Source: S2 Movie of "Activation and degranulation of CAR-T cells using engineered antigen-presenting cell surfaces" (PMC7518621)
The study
The authors print circular antibody spots (stamp posts 5 µm wide, 5 µm apart) on glass, then coat the glass with the adhesion protein ICAM-1, to imitate a target cell surface. They place human T cells on it, either non-transduced or carrying a chimeric antigen receptor (CAR) against CD19 or GD2, and compare their responses.

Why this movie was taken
It is one of three live recordings of single cells, one per cell type. Here a CD19.CAR-T cell is on spots of 233-4A, an anti-idiotype antibody that binds the CD19 CAR. Green is Fluo-4, a calcium dye that is brighter when calcium inside the cell rises. Red is the antibody spots, labelled with Alexa Fluor 568. The blue marks on the cell are not explained; they may be a tracking overlay (unsure). Single panel, confocal, 20x; 51 frames, about 5 s apart, printed clock 0 to 250 s. Scale bar 20 µm.

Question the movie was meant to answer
How do the cell's movement and its calcium signal behave over time on the antibody spots, and are the two related?

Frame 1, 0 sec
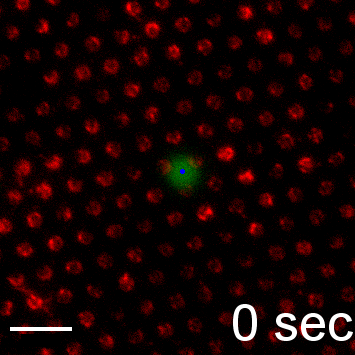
A CD19.CAR-T cell has come to rest on an artificial target surface where two signals are separated in space. ICAM-1 coats the glass and binds the integrin LFA-1, giving grip and supporting crawling, while the 233-4A spots are the only places where the CAR itself can be bound and clustered. In T cells generally, clustered CARs signal through their CD3ζ chains to ZAP-70 and PLCγ1; IP3 then empties the ER calcium store, and ORAI channels opened by STIM let in more calcium from outside. In T cells responding through their native receptor, sustained high calcium acts as a stop signal, rounding the cell and holding it where it found antigen. The movie tests whether CAR engagement couples calcium to movement in the same way.

At 0 s the cell is compact and round, about 12 µm across, with no leading lamellipodium or trailing uropod, so it is not visibly polarised for crawling. Its edge overlaps about three spots, so CAR could already be engaged, though overlap alone does not prove binding. Fluo-4 is moderate and diffuse; without a pre-contact baseline, I cannot say whether this is resting calcium or an early rise. The central dot is probably the start of a position track.

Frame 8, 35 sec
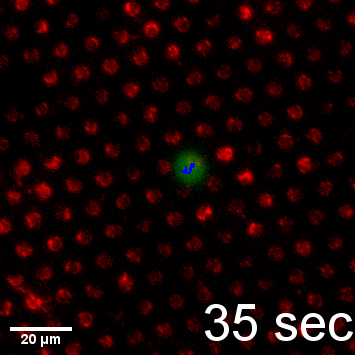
The cell is still shifting its footing rather than arresting. Over 35 s its body advances about 3 µm, less than its own diameter, along a path of only about 4 µm, so despite small sideways jogs this is a fairly directed drift of about 5 µm/min. The overlaid line grows with it from the starting point, so it is very likely a position track. The cell stays round, with no visible leading edge or uropod. Small, short-lived actin protrusions gripping ICAM-1 through LFA-1 could drive this, but so could a loosely attached cell rolling or rocking, since thin lamellipodia may not show with Fluo-4.

The move changes what the CAR can reach: the cell largely leaves two of the spots it overlapped and now covers one spot more fully, its centre coming from about 6 to 3 µm from that spot's centre. CAR binding there may be pulling it in, but one such step could be chance. Fluo-4 stays diffuse and essentially flat, so this contact has not yet produced a visible calcium response. Nor has the cell shown a stop linked to calcium.

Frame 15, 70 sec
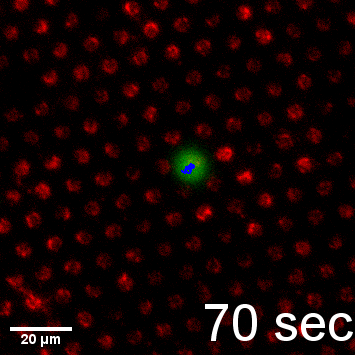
The cell now fires its first clear calcium transient while holding its place on the surface. Fluo-4 is still low at 40 s, nearly doubles throughout the cell by 45 s and peaks near 50 s. It then falls unevenly, with a small rebound at 60 s, and at 70 s is still almost half again its 35 s level. The steep rise fits IP3-driven release from the ER. The partial fall probably reflects pumps clearing calcium, with ORAI entry perhaps sustaining the remainder, though Fluo-4 cannot separate these sources.

The rise comes about 10 s after the cell settled more fully over one 233-4A spot, and it still covers that spot, which strengthens the case for CAR engagement there. A delayed response to earlier contacts or a spontaneous transient remains possible. The track folds back into a small tangle, so the cell jitters with less than 1 µm of net travel. That suits a calcium stop signal, but the advance had already ended by 40 s, before the calcium jump, so calcium probably did not start the stop, though it could help maintain it. The cell stays round; its wider glow probably reflects brighter Fluo-4, not spreading.

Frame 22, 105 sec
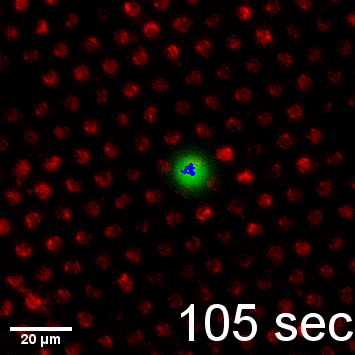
The cell's calcium response is becoming repetitive: instead of decaying after the first transient, Fluo-4 climbs again from 75 s, peaks at 80 and 90 s with a shallow dip between, falls back by 100 s and is bright once more at 105 s. The antibody spots stay about equally bright, so a focus shift is an unlikely cause. In T cells generally, such oscillations arise when IP3-driven ER release and ORAI entry alternate with clearance by pumps and mitochondria, and they can sustain NFAT signalling. CAR clusters that keep signalling could be supplying the IP3 here, but a few unevenly spaced rises sampled every 5 s do not establish a rhythm.

The cell remains round and confined, its track thickening into a tangle only a few micrometres wide. It rocks by 1–2 µm between some frames, and by 105 s its body has slipped about 2 µm, bringing its rim toward a neighbouring spot while still covering the earlier one. Its largest single step, between 90 and 95 s, falls while calcium is dropping, and the slip that follows is under way before the 105 s rise; the 80 s rise has no comparable displacement. New CAR contact may have contributed to the last rise, but calcium does not simply follow movement.

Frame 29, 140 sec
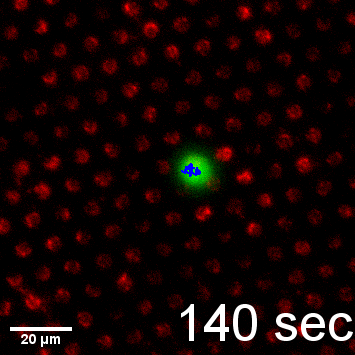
The cell's calcium has moved from separate transients to a sustained elevation: Fluo-4 stays high from 105 s with only shallow dips, the lowest at 125 s, then climbs steadily to its highest level so far at 140 s. In T cells generally, a plateau like this needs ORAI entry to keep pace with clearance, because the ER store alone would soon run down. Continued CAR signalling from the 233-4A spot still beneath the cell is the probable driver. Fluo-4 is still mostly below the image's ceiling, so the shallow dips are real features of the plateau, though oscillations faster than the 5 s sampling would be missed.

High calcium has not frozen the cell. It first jitters in place, then from about 115 to 125 s drifts roughly 1.5 µm toward a flanking spot, and by 140 s has swung back over the spot it already covered, while ending farther from the spot on its opposite flank. The cell remains round, with no visible leading edge, and its net progress, about 1.5 µm in 35 s, is far less than a crawling T cell would make. Calcium therefore coexists with loose confinement rather than complete arrest, and stays high whether the cell jitters or drifts.

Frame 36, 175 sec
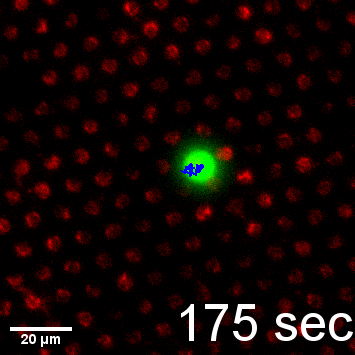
The cell's calcium plateau steps up to a higher level. Fluo-4 is level from 140 to 150 s, climbs from 150 to about 170 s, then stays very bright to 175 s, while the spots fade slightly rather than brighten, which argues against a focus change. This climb takes longer than the first transient's abrupt jump, so it probably reflects stronger ORAI entry outpacing clearance, though renewed ER release could contribute. From about 155 s the cell centre is clipped in the image, which could hide further fluctuations.

The cell remains round and, between 145 and 155 s, shifts about 1.5 µm to sit almost centred over the 233-4A spot it has kept under it, its fullest cover of that spot so far. The climb begins during this move, so fuller CAR engagement there is a plausible trigger, though one coincidence cannot prove it. As calcium rises further the body slides on by 1–2 µm, back toward flanking spots, so new contact with those came too late to start the climb but could help maintain it. Even this stronger signal accompanies confined drifting, not complete arrest.

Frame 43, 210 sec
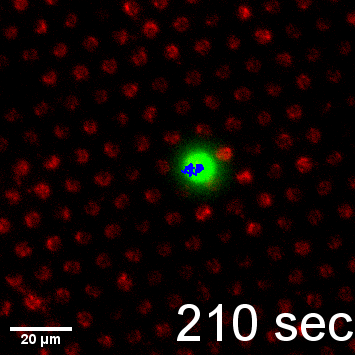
The cell now holds its calcium high while going nowhere: from 175 to 210 s Fluo-4 stays close to its highest level, and the body ends within about half a micrometre of where it began. The cell centre is clipped, but the unclipped glow around it dims by roughly a tenth from about 185 s, so calcium may already be easing slightly, or the dye bleaching, since the antibody spots also fade slowly. Such a plateau probably needs continuing ORAI entry, driven by CAR signalling from the 233-4A spot still under the cell.

The lack of net travel is not stillness. The cell still rocks about 0.7 µm between frames, as much as at lower calcium, and makes an excursion of more than 1 µm around 195–205 s before returning, so its track mostly fills in at the newest end. Loss of net travel at the strongest calcium signal would suit a calcium stop signal, but the cell was similarly confined from 35 to 70 s at much lower calcium, and CAR or LFA-1 attachment could tether a rocking cell independently of calcium. It remains round, with no detectable spreading or polarisation.

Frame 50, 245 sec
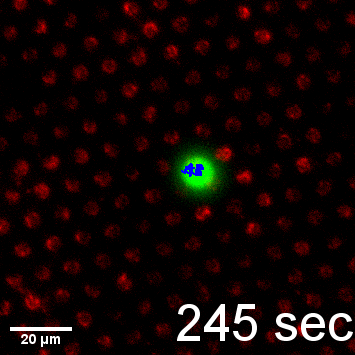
The cell keeps its calcium high, but slightly below its peak. The slow dimming of Fluo-4, seen in both the shrinking clipped centre and the fainter glow around it, continues to about 235 s and then levels off to 245 s. ORAI entry is probably still almost keeping pace with clearance. The small decline could reflect weaker CAR signalling, calcium-dependent ORAI inactivation or Fluo-4 bleaching; the antibody label also fades a little over the same time, so bleaching is a real possibility.

The cell resumes net movement without any sharp change in calcium. From about 215 to 235 s it slips roughly 2 µm, including a step of more than 1 µm at 230–235 s, moving off-centre from the 233-4A spot it has held, then swings back about 1 µm by 245 s with its rim further over one flanking spot. The dimming was already under way before the slip and does not speed up with it, so loss of CAR contact did not clearly lower calcium. A small fall in calcium before the slip could in principle have loosened the cell, but similar slips occurred while calcium was rising. Across the recording, calcium rises strongly while the round cell stays loosely confined, without a consistent step-by-step link to its movement.

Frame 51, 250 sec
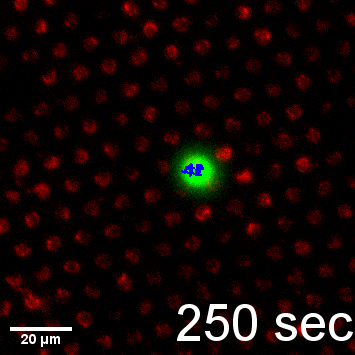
The cell ends the recording with its calcium still high and its position essentially unchanged. Over these last 5 s, Fluo-4 stays very bright across the round body and no longer dims, so the slow decline has levelled off rather than become a return toward baseline. ORAI entry probably still nearly balances clearance, sustained by CAR signalling from the 233-4A spots the cell overlaps.

The cell shifts by only about half a micrometre, an ordinary step for it, and its track only fills in within the existing tangle, which suits continued loose attachment through CAR, LFA-1 or both. It shows no visible spreading or leading edge. Since the early advance had ended before the first transient and small slips continued at high calcium, this cell shows the two together but not that calcium causes the confinement. Separating calcium's effect from adhesion would need comparison with cells lacking CAR engagement, or with calcium entry blocked.

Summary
This CD19.CAR-T cell sits on glass where ICAM-1 offers integrin grip and only the 233-4A spots can bind its CAR. In T cells generally, clustered receptors drive IP3-dependent ER calcium release, then ORAI entry (PMC10758431 reviews this pathway). This probably operates here, though Fluo-4 reports only total cytosolic calcium.

From 0 to 35 s the round cell drifts about 3 µm and comes to cover one spot more fully, its calcium low and flat. Calcium jumps at 45 s, peaks near 50 s and partly falls by 70 s. It rises again around 75–90 s, dips at 100 s, and from 105 s stays elevated. A further climb from 150 to about 170 s, beginning as the cell centres itself over its retained spot, leads to a very bright plateau. This dims slightly from about 185 to 235 s, then levels off to 250 s.

Throughout, the cell jitters and slips within a track about 7 µm wide. It ends roughly 5 µm from its start, without visible spreading or polarising.

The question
The cell moves little and without lasting persistence, while its calcium goes from a transient, through repeated rises, to a sustained high level. The movie answers the descriptive part clearly (0, 70, 140 and 210 s show the progression) and the relation only partly. Confinement and high calcium coexist, as also reported for T-cell hybridomas on anti-TCR-coated slides, where calcium is mostly sustained and cells are nearly immobile (PMC3784497). However, the early drift ended before the 45 s jump, and the cell's frame-to-frame rocking, about 0.6–0.7 µm per 5 s, is no smaller at high calcium. The high plateau from 175 to 210 s has the least net travel but ordinary rocking, and slips still occur at 115–125 s and 215–235 s. No step-by-step link is evident. One cell, clipped Fluo-4, possible bleaching and tracking error prevent a causal conclusion. In the companion recording, a GD2.CAR-T cell on its own antibody settles with smaller steps once its calcium is high, so this cell's loose hold need not be typical.

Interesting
1. Calcium builds in stages while the cell keeps covering the same spot. Signalling might accumulate as CARs cluster, fuller contact at 145–155 s might trigger the last climb, or ORAI entry might gradually take over from store release. The staging is clear, the cause a guess. Test by imaging labelled CAR and ZAP-70 alongside a ratiometric calcium dye, with and without an ORAI blocker or external calcium.

2. The cell stays round despite high calcium. On uniform ligand-bearing bilayers, CAR-T cells spread their contact from about 42 to 156 µm² between 1 and 8 min (PMC13440243). Here small spots may fail to trigger actin-driven spreading, or a thin contact may escape Fluo-4 at 20x; the other two recorded cell types also look round, so this need not be special to the CD19 CAR. I am fairly sure of the round body, unsure about its footprint. TIRF or interference reflection imaging with an actin reporter would tell.

3. Slips that change overlap with the spots do not visibly switch calcium off. Signalling may persist from the retained spot, or outlast contact. Confidence is low, because clipping hides small changes. Test by lifting cells off spots with a micropipette, or by varying spot spacing, at lower detector gain.

